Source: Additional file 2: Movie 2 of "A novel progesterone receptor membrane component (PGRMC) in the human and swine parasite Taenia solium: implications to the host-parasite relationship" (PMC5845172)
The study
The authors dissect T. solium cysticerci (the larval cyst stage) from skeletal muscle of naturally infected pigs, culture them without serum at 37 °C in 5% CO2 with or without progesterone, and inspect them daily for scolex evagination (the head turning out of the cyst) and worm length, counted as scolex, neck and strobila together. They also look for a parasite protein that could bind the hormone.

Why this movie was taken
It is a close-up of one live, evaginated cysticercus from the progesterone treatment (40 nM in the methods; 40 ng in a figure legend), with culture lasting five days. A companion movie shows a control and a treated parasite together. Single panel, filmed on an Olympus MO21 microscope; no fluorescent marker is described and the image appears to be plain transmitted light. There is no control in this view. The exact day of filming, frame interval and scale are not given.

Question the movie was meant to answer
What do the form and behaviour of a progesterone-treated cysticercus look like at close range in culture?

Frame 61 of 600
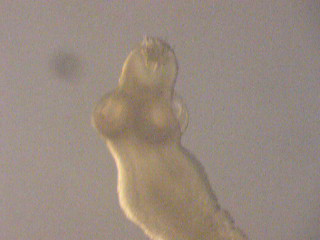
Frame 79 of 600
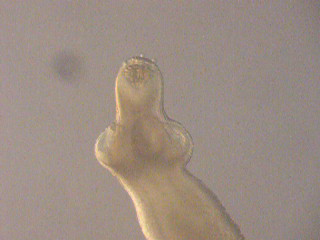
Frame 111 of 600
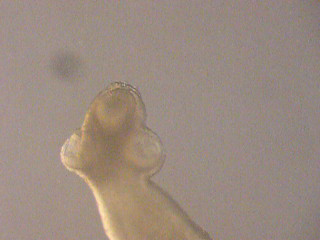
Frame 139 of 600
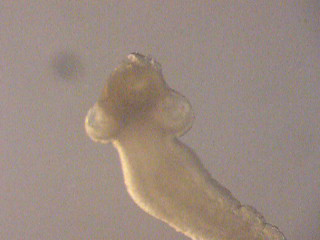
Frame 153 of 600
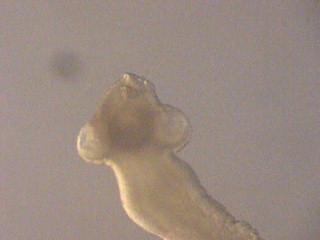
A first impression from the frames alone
Rostellar extension and sucker protraction alternate, as if they exclude each other. Seen: the rostellum is a long column near frames 61-86, 257-291 and 411-445, and in each case the suckers sit low near the neck. Suckers reach hook level near 111-139, 188-240, 308-365 and 479-515, and in each of these periods the rostellum is shorter or domed. I find no frame with a fully extended column and a sucker beside the hooks. The earlier notes treat the two behaviours separately; the alternation over about three cycles is not explained. Inference: the scolex may work as one near-constant-volume muscular body, so tissue sent into a sucker is not available for the column. Alternatively, a nerve circuit may switch between a probe and a regrip phase. Foreshortening could exaggerate the effect, because a tilt that shortens the column also moves near-side suckers forward.

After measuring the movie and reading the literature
Tapeworm snout shortens as single suckers reach forward
In one cultured pork-tapeworm larva the hooked snout stretched and shortened three times, and in all three shortenings one sucker slid far forward, but the two movements overlapped and did not strictly exclude each other.

What cannot be tested comes first: there is one worm, one viewing angle and no control at this scale, and the companion movie's heads are only about 15-20 pixels wide. Cause and generality are therefore open.

A tapeworm's head carries two kinds of holding gear: a hooked snout, the rostellum, and four muscular suckers. The first reader saw them alternate, as if each excluded the other. I measured both from the neck, so that neither was defined by the other.

The alternation has a real core. The snout lengthens three times, and in 3 of 3 shortenings a sucker moves far forward. Snout and foremost-sucker height are moderately opposed (r = -0.44; block bootstrap -0.63 to -0.10), with the same sign in each cycle. Three cycles are few.

Strict exclusion does not hold. Average sucker height barely follows the snout (r = -0.14), and the lowest sucker sits higher when the snout is long. There are five sucker advances, or four on a stricter peak rule, for three snout extensions. Both are low in 5 of 49 frames, and the shortage of joint 'long and forward' time loses significance at a lower threshold (p = 0.10). One sucker climbs the side of a still fairly long snout while others stay at its base, and a second reading of nine frames agrees. At all five advances only one visible sucker passes 45 pixels, but this depends on the axis: by eye, two flank the hooks around frame 205.

I first thought that the sucker led the snout. It does not survive testing: offsets were -8, -2 and +3 frames, all within landmark error.

The absence of a full snout with a sucker beside the hooks says little. No sucker exceeds 80 pixels in any pose of the main set, and the snout exceeds that in 33 of 49 frames.

Foreshortening contributes when the head turns, but the shortened head is also wider, and outline area changes less than length (exponent 0.24). This fits a soft muscular body without proving constant volume. A nerve-driven sequence remains possible.

The passages read in the paper describe a worm 'looking for anchorage' and report no such timing; Figure 1 shows whole worms and Figure 3 sections. The nearest opened paper is the source itself; another tapeworm study mentions muscle fibres linking suckers. Nine searches found no measured equivalent, though the movements themselves are textbook knowledge. What remains is modest: overlapping snout shortening and single-sucker reach in one worm.

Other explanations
1. Tilt/projection. Sole cause about 0.1; as contributor about 0.5. FOR: clear out-of-plane turns (f110-130, f480-570), no second angle. AGAINST: fixed-width foreshortening predicts area proportional to H, observed exponent 0.24 (0.13-0.38); at f286-308 one sucker passes its neighbours with the hook crown still in view.

2. Strict constant-volume trade-off, about 0.15. FOR: head wider when short. AGAINST: both-low frames; an isolated constant-volume cylinder predicts exponent 0.5, observed 0.24. Suckers and exchange with the neck make this weak either way. Volume not measured.

3. Nerve switch between two phases, about 0.1. FOR: sucker advance accompanies 3 of 3 column falls. AGAINST: 5 (or 4) sucker maxima to 3 column maxima, overlap, suckers not acting as a set. No neural data.

4. Chance association of two slow movements, about 0.15. FOR: 3 cycles only, wide bootstrap, one threshold p=0.10. AGAINST: same sign in each cycle.

5. Arithmetic from judging suckers against hooks: part of the first reader's impression; gap vs H r=0.83. It does not explain H vs S, both measured from the neck.

6. Progesterone effect: cannot tell.

Rivals 1-3 can coexist with the best explanation; the numbers are not exclusive.

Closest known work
PMC5845172 (passages opened): nearest. Same movie, same general behaviour ('looking for anchorage'). Left as new: only the measured relation of rostellum length to single-sucker position in this one worm.
PMC2917415 (passages opened): Mesocestoides corti; mentions muscle fibres attaching suckers to each other, citing Terenina et al.; possible anatomical basis, no such behaviour in passages read.
PMC3591161 (passages opened): T. solium cysticerci in vitro, motility as a viability check; nothing on suckers in passages read.
PMC6628880 (passages opened): shark tapeworm attachment; no live sucker timing in passages returned.
PMC12900441 (opened): T. solium culture; no match for sucker, rostellum or motility.
PMC5889248 (passages opened): T. saginata endoscopy; no scolex kinematics in passages returned.
Rostellum protrusion and independent sucker movement are textbook knowledge (recalled, not retrieved). Nine searches gave no measured equivalent; older parasitology literature is largely outside this index.

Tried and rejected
Sucker-leads-column: tested on 3 shortenings, half-change offsets -8, -2, +3 frames, every jitter interval includes zero; withdrawn. Staggered-phase claim from the positive 40-50-frame lag: within the shift null, P=0.13; withdrawn. Hook-relative sucker position as test: partly tautological. Silhouette area as volume test: only argues against pure foreshortening. Hook-ring ellipse as tilt gauge: considered, not calibrated, not used. Companion movie: heads too small. Sucker identity through body turns: not kept, so no order of the four suckers. Automatic all-frame tracking: not made.

